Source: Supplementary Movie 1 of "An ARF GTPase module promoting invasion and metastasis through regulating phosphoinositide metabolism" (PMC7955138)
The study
The authors grow human prostate cancer cells (PC3, derived from a bone metastasis) in three-dimensional extracellular matrix gel and measure growth and invasion separately. They ask what the ARF GTPase exchange factor IQSEC1 does in these behaviours, for example by depleting it with shRNA.

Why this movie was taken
It is the control, PC3 cells expressing a non-targeting Scrambled (Scr) shRNA; a companion movie shows cells expressing an IQSEC1 shRNA (KD4). Single cells were plated in medium with 2% growth factor reduced Matrigel on a Matrigel-coated well; the multicellular structures grown this way are called acini. The movie is one greyscale panel, apparently phase contrast, with no fluorescent marker visible. The methods state IncuCyte imaging with a 10x objective, every hour for 4 days, starting about 4 h after plating. The file has 118 frames, so the exact interval and duration of this clip are unsure; no clock or scale bar is seen in the frames supplied.

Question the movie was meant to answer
How do the size and shape of control PC3 structures in matrix change, if at all, over several days?

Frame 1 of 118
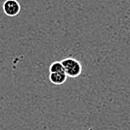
PC3 cells are prostate cancer cells from a bone metastasis, here carrying a non-targeting shRNA, so their IQSEC1 should be intact. They sit on a bed of Matrigel, a basement-membrane gel rich in laminin and collagen IV, with dilute Matrigel in the medium above. Cells grip such a matrix through integrins, and each can divide to build an acinus or push actin-driven protrusions into the gel and invade. Those behaviours need not go together. IQSEC1 loads GTP onto ARF GTPases, which in other cells control the trafficking of integrins and growth factor receptors and local phosphoinositide signalling, so it could influence either one. This control sets the baseline of growth and shape against which the knockdown will be read.

At the start, the cells are compact and rounded, with smooth edges and no visible protrusions, as expected of cells that have only recently settled and have probably not yet spread or polarised. Three cell bodies touch in a small cluster, and a single cell lies apart. The two smaller, closely apposed cells of the cluster could be daughters of a recent division, but cells that simply landed together would look the same. The surrounding gel is open, leaving room to grow or invade.

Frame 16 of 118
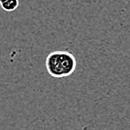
The cells in the cluster have compacted into one small, nascent acinus, putting cell-cell contact ahead of invasion. The separate lobes were drawn together within about five frames, first into an elongated mass and then a rounded one, and projected area fell by nearly a fifth. Cell-cell adhesion plus actomyosin tension at the cortex would produce this, by widening contacts and shrinking the exposed surface. N-cadherin is a likely adhesion, since clusters of PC3 cells need it to migrate together in Matrigel, but these cells lack alpha-catenin, which normally couples cadherins to actin (PMC3554680).

Compaction does not freeze the cells. A cleft between lobes shifts and later smooths over, and the long axis changes direction, so the cells are probably rearranging or the whole acinus is turning. From frame 5 to frame 16 the compacted body regains about a quarter in area, back to that of the original cells combined. Cell growth could do this, as could flattening or looser packing. No protrusion enters the gel.

The lone cell stays single and round until about frame 13, then shows two touching bodies at frame 15. It has probably divided, although the field edge cuts it off.

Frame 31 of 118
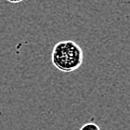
The acinus opens into lobes and then recompacts, so its first compaction was reversible. Lobes bulge from about frame 20, three with deep clefts between them are clear by frame 23, yet by frame 26 the boundary is nearly smooth again. The cells stayed attached throughout, which suggests a shifting balance between cell-cell adhesion and cortical tension. Cells rounding up for mitosis and then reintegrating would also produce this, but no cytokinesis can be followed here. A neighbouring structure likewise goes from two-lobed to rounded.

The recompacted acinus covers about a fifth more area than at frame 16 and has a finer internal texture with less distinct cell borders. Most of the gain comes as the lobes open, between frames 19 and 21, and is kept after they close. Cell division or enlargement is likely, though flattening or a change in focus could contribute. It still sends no protrusion into the gel, and nearby debris shifts with it, so its displacement is not migration. At frame 17 the former lone cell is wholly in view as two touching bodies of similar size. That supports a division, since no partner was seen beside it earlier.

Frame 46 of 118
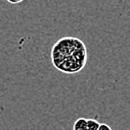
The acinus is now growing while keeping its compact form, which strengthens the earlier hint of growth. Its diameter rises by about 15% and its projected area by roughly a third, fairly gradually over the interval, as expected if cells are enlarging and dividing inside a cohesive mass. No division can be resolved, and some flattening could contribute.

The deep clefts do not return. Blunt corners appear and fade around the edge before the outline becomes nearly circular, so adhesion and cortical tension probably absorb local bulges as the cells move. The interior pattern also keeps changing: bright patches shift or vanish between frames, suggesting rearrangement or rotation. None persists in one place, so they give no evidence of a stable lumen.

No protrusion enters the gel, so this acinus shows growth without visible invasion. The lower neighbour instead ends up as several bulging lobes, so compaction is not synchronised between structures; image drift alone would not create its clefts.

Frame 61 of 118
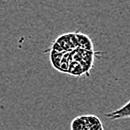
The acinus has begun probing the matrix while still growing, so enlargement came first and protrusion followed. Tiny projections appear at its edge around frames 51 to 53, many short spikes ring it at frame 56, few remain at frame 59, and by frame 61 longer, thin processes reach out on opposite sides. This turnover fits actin-driven, filopodia-like protrusions testing integrin grip. Retraction fibres are less likely, since the edge is advancing overall. No cell body has followed them, so this is probing rather than established invasion.

Projected area rises by about half, but not evenly: nearly a fifth is added in the single step to frame 56, just as the ring of spikes appears, and is kept. Growth by division is too gradual to explain that step, so the acinus probably flattened as its cells gained traction. Flattening would also explain the sharper bright seams inside, probably cell borders. The outline turns angular, suggesting uneven pulling or cell bulging.

The lower neighbour recompacts, whereas a tapering, fork-tipped process from another cell or acinus extends into view nearby. Control structures therefore switch to protrusion at different times.

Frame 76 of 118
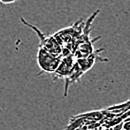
The acinus has moved from probing to sustained outgrowth, with a brief retreat first. Most spikes withdraw by frame 66, leaving it nearly round. New ones then appear beside a wedge-shaped cell, and that site builds a thicker, tapering protrusion by frame 73. Two more long processes, on other sides, extend within about three frames. Their broader bases suggest that cells are pushing cytoplasm behind an actin-driven, integrin-anchored tip. No cell body has left, so this is early invasion at most.

Seams inside converge on the centre around frames 69 to 71, suggesting cells arranged like a rosette, then split into several bright foci. These do not establish a lumen. The body's projected area rises by roughly half, through growth, flattening or both.

Below, the fork-tipped process contacts the lower neighbour by frame 63, and by frame 69 the two share one outline. Control structures can therefore also enlarge by merging, not only by proliferation.

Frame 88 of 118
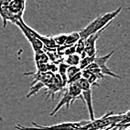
The acinus has passed from outgrowth to collective invasion: cells appear to be moving into the protrusions while staying attached. The clearest case is the thick protrusion opposite the bridge, where a slender process at frame 76 becomes a spindle about as wide as a cell by frames 84 to 88. A cell body has probably followed the integrin-anchored tip, though no nucleus is resolved.

Another process reaches a neighbouring acinus by about frame 78, stays thin for several frames, then widens into a bridge that elongated cells seem to enter. Its contact persists, so the tip probably formed adhesions. Contact does not always hold: a long, curved process touches the lower neighbour at frame 81 and is gone by frame 82. A new process from the same region arrives there at frames 87 to 88.

The outline between the protrusions straightens or turns concave, as expected if they pull on the acinus. Inside, some cells line up as parallel spindles and the rosette is lost, so the bright foci were not a stable lumen. The body's area, without the processes, rises by about half, so growth or spreading continues alongside invasion.

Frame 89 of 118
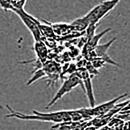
Cells are still feeding into the invasive processes, and the clearest new case is the outgrowth beside the one touching the lower neighbour. That process was a slender spike at frame 88. It now lengthens while its base swells into a wedge with a rounded, textured core, probably a cell body following the anchored tip. Its neighbour keeps its contact and thickens slightly, so the touch is more than a passing probe.

Protrusion is uneven around the acinus. A new tapered process grows out beside the forked one and the thin lateral spike lengthens, while the forked and lower lateral processes hardly change. This suggests local control of actin assembly and adhesion. The lower neighbour also extends its tips. Debris and neighbours shift together, so the acinus has not migrated.

Cells along the edge between the bridge and the thick protrusion look more stretched, consistent with tension between these anchors. The main body is slightly shorter, perhaps because cells are entering the protrusions, so this step gives no evidence of growth.

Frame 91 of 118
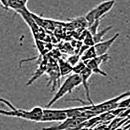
Invasion is advancing cell by cell, with some processes filling while others empty. Beside the contact with the lower neighbour, the wedge becomes a teardrop-shaped cell, with a bright seam now marking it off from the acinus and its tip at or near the neighbour by frame 90. This strengthens the view that cell bodies follow anchored tips. On the flank, a long cell pushes out along the lower arm of the forked process at frame 90, but by frame 91 that arm is short and thin again, so such an advance can reverse within one frame. The process contacting the neighbour likewise thins to a kinked thread by frame 91; it stays attached, but its earlier thickening did not last, probably because cytoplasm withdrew or tension fell.

The leading spindle opposite the bridge pulls its tip back and is more sharply outlined at its base. It could be loosening from the acinus, but separation is not established. The lower lateral process shortens at frame 90 and re-extends by frame 91, showing how quickly adhesion and actin assembly can turn over.

The lower neighbour lengthens its forked process while a rounded cell body appears along it, perhaps advancing outward. No clear growth is evident.

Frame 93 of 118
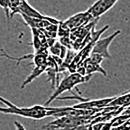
The acinus is reinforcing its leading invasive strand with more cells. The spindle opposite the bridge re-extends by frame 92, and by frame 93 it is a broad strand leaving the field, with another elongated cell lined up behind it. This corrects the earlier suggestion that it was loosening: the seam at its base is probably a border between cells in file. The acinus edge between strand and bridge draws into a notch, consistent with cells moving or pulling toward both.

Elsewhere, probing remains reversible. The kinked process loses contact with the lower neighbour at frame 92 and has largely withdrawn by frame 93, so that contact was temporary. The forked process shoots out and retracts within two frames, leaving a wider, sheet-like web between its tips. Beside it, a long cell inside the acinus now aligns with a tapered protrusion, probably preparing to follow it.

The teardrop cell keeps its tip near the neighbour, whose own thin process thickens and reaches toward it. The neighbour's rounded cell flattens into its strand.

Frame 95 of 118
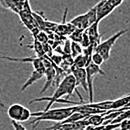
Cells are now committing to some protrusions and abandoning others. The web between the forked tips draws into a single tapered process while a textured cell body fills it, so this broad, probably actin-rich sheet became a route for a cell to advance. Beside it, the tapered protrusion curls back at frame 94 and is gone by frame 95, correcting my guess that the aligned cell would follow it outward. New probes appear: a spike at the notch between bridge and strand, and a long process that touches the lower neighbour. The teardrop cell keeps its extended tip, now at the neighbour's edge.

In the lower neighbour, the invading cell's long arms disappear and by frame 95 it is a bright-edged, two-lobed ball on a thin tether. Mitotic rounding with division would lower its grip on matrix this quickly, so invading cells may still proliferate. Detachment, early death or two overlapping cells remain possible, as no chromosomes are visible.

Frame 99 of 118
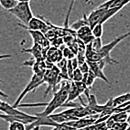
Invading cells are now linking the acinus to its lower neighbour. The teardrop cell stays partly anchored in the acinus, while its front merges by frames 98 to 99 with a flattened junction that other elongated cells also enter. A second process lengthens and meets this network, so integrin-anchored tips are probably becoming routes for exchange or merging.

The two-lobed ball separates into two bodies at frame 96; one remains rounded at frame 97, while elongated cells appear nearby. This favours division over death, although chromosomes are invisible and the bodies cannot be followed with certainty.

The formerly forked, cell-filled process withdraws completely at frame 98, then returns thinner and branched, correcting my view that its cell had committed to advancing. The thick strands develop narrower, sharply bordered bases, probably as cells move or loosen there.

Inside, bright gaps and spindles give way to many compact profiles, consistent with rapid rearrangement and no lasting lumen; focus may contribute, so they do not prove added cells.

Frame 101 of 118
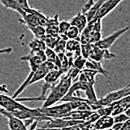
The acinus is reinforcing its links to neighbouring structures while weaker probes are withdrawn. Beside the teardrop cell, the slender processes at frame 99 give way to a thick column by frame 100 and an arched bridge to the lower neighbour by frame 101, with an open gap beneath it. Cytoplasm or whole cells have probably moved along the anchored processes. The teardrop cell itself advances little, and its front becomes a distinct point again, so merging is not complete.

The bridge to the other acinus loses its narrow neck, and elongated cells now run through it. Its sharply bordered base was therefore a passing state, not lasting detachment. The spike at the notch thickens at frame 100, then disappears by frame 101. Compact, rounded cells now sit there, through retraction or mitotic rounding.

A rounded cell near the lower neighbour appears to spread into a spindle, so rounding there need not mean death. Interior profiles keep reshuffling without a stable lumen.

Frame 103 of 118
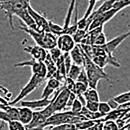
The acinus is packing its links to the lower neighbour with cells. The open gap beneath the arched bridge is mostly gone: rounded bodies gather at the bridge's foot at frame 102, and by frame 103 a chain of compact cells joins the two structures. The teardrop cell's front broadens into the neighbour. On the far flank, a straight, thin process attached near the neighbour widens at its base at frame 102 and becomes a spindle by frame 103, again as if a cell body followed an anchored tip.

Probing resumes at the notch, where short spikes at frame 102 lengthen beyond the field by frame 103. The rounded cells seen there give way to flattened ones along the edge. Many interior cells now stretch toward the lower links, consistent with tension or movement along them.

Among these, one large, sharply outlined sphere stands out by frame 103. Mitotic rounding is likely, though loosening or early death would look similar. Two touching round bodies in the neighbour's strand could be daughters, but no division was seen.

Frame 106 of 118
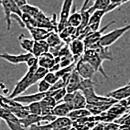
Invading cells are consolidating their routes: processes fill with cell bodies, and the link to the lower neighbour spreads into a broad, cohesive junction. On the flank facing away from the thick column, a tapering process becomes a well-bordered spindle by frame 106, while on the opposite flank a slender probe lengthens and thickens. Both support cell bodies following anchored tips. The chain of compact cells becomes a smooth column at frames 104 to 105, then a flatter, paler sheet continuous with the neighbour, probably as cells spread on their new adhesions.

The large sphere is already unrecognisable by frame 104, and no daughters can be traced. Mitotic exit or respreading fits; dying would probably have left a persistent shrunken body, but this is not excluded. Other rounded cells appear, including one among the thickening processes at the notch, which is now filling. Interior profiles keep exchanging without a stable lumen, so reorganisation is clearer here than net growth.

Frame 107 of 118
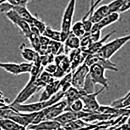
The invading strands are resolving into files of cells, and the lower junction is becoming more aligned as its cells elongate. Several compact cells there give way to long, curved, nearly parallel spindles joining the acinus and its lower neighbour, as expected if cells stretch or migrate along shared adhesions and matrix under tension. In the strand opposite the bridge, a cell now forms a blunt finger beside the main file. The bridge narrows into two files and loses its side spikes, while the process at the notch stays filled with a cell.

Near the lower link, a flattened cell with a probable nucleus occupies the site of the forked process; a thin arched tether and an open gap appear below it, so that part of the junction remains changeable. One cell in the junction rounds up, while the round cell near the notch persists. Mitosis is possible, but no division is visible. The ring-like profile inside is lost to irregular ones, again without a stable lumen; neighbours shift together, so acinus migration is not shown.

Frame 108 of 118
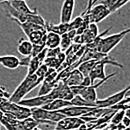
Invading cells are moving outward along processes that are already anchored, so single bodies now begin to stand apart from the acinus. At the notch, a bright granule inside the filled process shifts outward by about a quarter of the cell's visible length and the cell's inner end follows a little, which suggests that the cell itself advances. On the flank between the bridge and the thick column, a process holding a file of cells becomes a bright-edged teardrop body on a thin neck. That could be a cell pulling away or rounding as its grip weakens; it is still tethered.

The blunt finger beside the main strand is gone, so that advance was reversible. The bridge's two files spread into a broader, paler sheet. In the lower junction, curved spindles give way to a fan-shaped flat cell, and the rounded cell is lost, through respreading or an unseen division. The arched tether now ends in a free tip.

A cell bulging from the flank rounds into a sphere and another appears inside, consistent with mitosis but unproven.

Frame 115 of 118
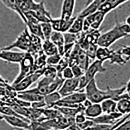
Invading cells are detaching only briefly, then re-anchoring, so the structure stays a connected, branched network. The teardrop body and the notch cell both stand clear of the acinus as rounded bodies at frame 109, with open gel between, but spindles at both sites rejoin it from frame 110. The notch cell's departure was therefore temporary, if these are the same cells; identities near the field edge are uncertain. The flank sphere spreads into a tapered cell, which favours temporary rounding over death.

Proliferation probably continues during invasion: near the lower junction, one dark, rounded cell at frame 114 is replaced in the same place at frame 115 by two closely apposed, similar-sized smaller cells. This is another candidate division, after the ball that split in the neighbour at frames 95 to 96.

Cells also keep moving inside. A large bright inclusion, probably a vacuole, appears to travel two or three cell widths along the flank with its host cell. Toward the lower neighbour, cells flatten enough to reveal probable nuclei, and the gap beside the thick column narrows to a slit. On the opposite flank, a ragged chain of cells links up by frame 115.

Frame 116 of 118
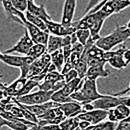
Cells keep streaming through the connected network, and traffic toward the lower neighbour is the clearest movement. The vacuole-bearing cell probably slides along the flank to the foot of the thick column: its large bright inclusion shifts by about one and a half cell diameters in one frame, leaving a flat, pale cell at its former site. This supports the earlier view that the inclusion travels with its host, and suggests that the column can act as a route toward the neighbour, although no crossing is seen.

In the lower neighbour, a row of rounded cells largely gives way to spindles, with one round body left, so most have probably respread on matrix or nearby cells. The two candidate daughters are no longer a recognisable pair; spreading after division would explain this, but it leaves the division unconfirmed.

Between strand and bridge, elongated cells now form a continuous concave band, consistent with tension between the anchors. The notch cell's dark body draws outward from it, so its attachment is again weak. On the opposite flank, the ragged chain gains a rounded body.

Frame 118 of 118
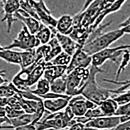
The network is still remodelling at the end, with invading cells able to reverse and rejoin the acinus. The notch cell withdraws its outer end at frame 117 while its inner end pushes back into the band, then rounds up against the acinus by frame 118, so its outward move lasted only one frame. The vacuole-bearing cell shifts slightly outward, then moves part of the way back along the flank; its passage to the neighbour was not completed. Both reversals probably reflect changing adhesion and actomyosin contraction, although mitotic rounding could explain the notch cell.

On the opposite flank, a cell narrows at frame 117, then spreads a broad, spiky lamella onto the acinus edge. The ragged chain resolves into a spindle with a long process, leaving a dark, spiky body nearby. Below, a cell flattens into a thin sheet linking the structures.

Across the movie, this control grew compactly, then became an invasive, multicellular network with no stable lumen. Attributing any of this to IQSEC1 requires the knockdown comparison.

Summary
PC3 cells adhere to one another and to a laminin-rich matrix; the balance between these attachments, actin-driven protrusion and cortical tension probably sets the acinus's form. Control cells began as a small, smooth cluster (frame 1), compacted within about five frames, reopened into lobes around frames 20–23, then grew while staying rounded through frame 46. Thin, reversible spikes appeared around frames 51–56, with an abrupt gain in area at frame 56 that suggests flattening, followed by sustained processes by frames 73–76. From about frames 84–88, cell bodies appeared to enter these processes while remaining attached, turning them into strands. Some contacts with neighbouring structures were brief (frame 81), but others anchored and thickened into bridges and a shared junction (frames 99–107). Other cells withdrew, rounded, or detached and rejoined, so invasion advanced through repeated extension and retraction. By frame 118, the acinus was part of a branched network without a stable lumen. If frames are hourly, compact growth filled roughly the first two days and strands formed during the fourth, but the interval is unconfirmed.

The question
The movie answers the question clearly for this structure's shape and partly for its size. The control acinus changed from a smooth cluster (frames 1–46) to a spiky body (frames 56–76), then to an invasive, connected network (frames 88–118). Its body covered nearly four times the starting projected area by frame 76. Proliferation probably contributed: probable divisions appear in neighbouring cells (frames 14–17 and 94–97) and near the junction (frames 114–115), though chromosomes are invisible, and flattening and cell enlargement could add area too. After frame 88, strands leave the field and structures join, so the size of one acinus can no longer be defined. In the companion KD4 movie, the acinus also enlarges, to just under three times its starting area at frame 76 and about four times at its last frame (96), but stays a compact body with short protrusions and no cell-filled strands. That fits a need for IQSEC1 in invasion more than in growth, as in breast cancer spheroids, where its depletion nearly stops outward migration (PMC7159923). One acinus per condition, without a scale bar, cannot establish the typical response.

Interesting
First, protrusion follows a long compact phase and starts at different times in neighbouring structures. Acinus size, matrix remodelling or accumulated signals could set a threshold; the delay is clear here, its cause unknown. Varying starting cell number and matrix stiffness, or inhibiting proteases, while tracking onset would help separate these.

Second, processes reach neighbouring structures, and some contacts become cell-filled links (frames 63–69, 78–88, 99–107). Matrix tension or secreted cues might guide them, though crowding makes chance contact plausible, and the contact at frame 81 did not last. I am confident that structures connect, but unsure that they attract each other. Differently labelled acini, matrix-fibre imaging and laser cutting could test guidance, tension and cell exchange.

Third, a large bright inclusion appears to travel with a cell along the flank (frames 109–118). It could be a macropinocytic vacuole, an intracellular lumen or a remnant of cell engulfment. Engulfment may be less likely, since PC3 cells lack alpha-catenin (PMC3554680) and its loss impairs cell-in-cell formation in other tumour cells (PMC4648412). Its identity is uncertain. Dextran uptake, membrane and lysosome markers, and confocal imaging could distinguish these.

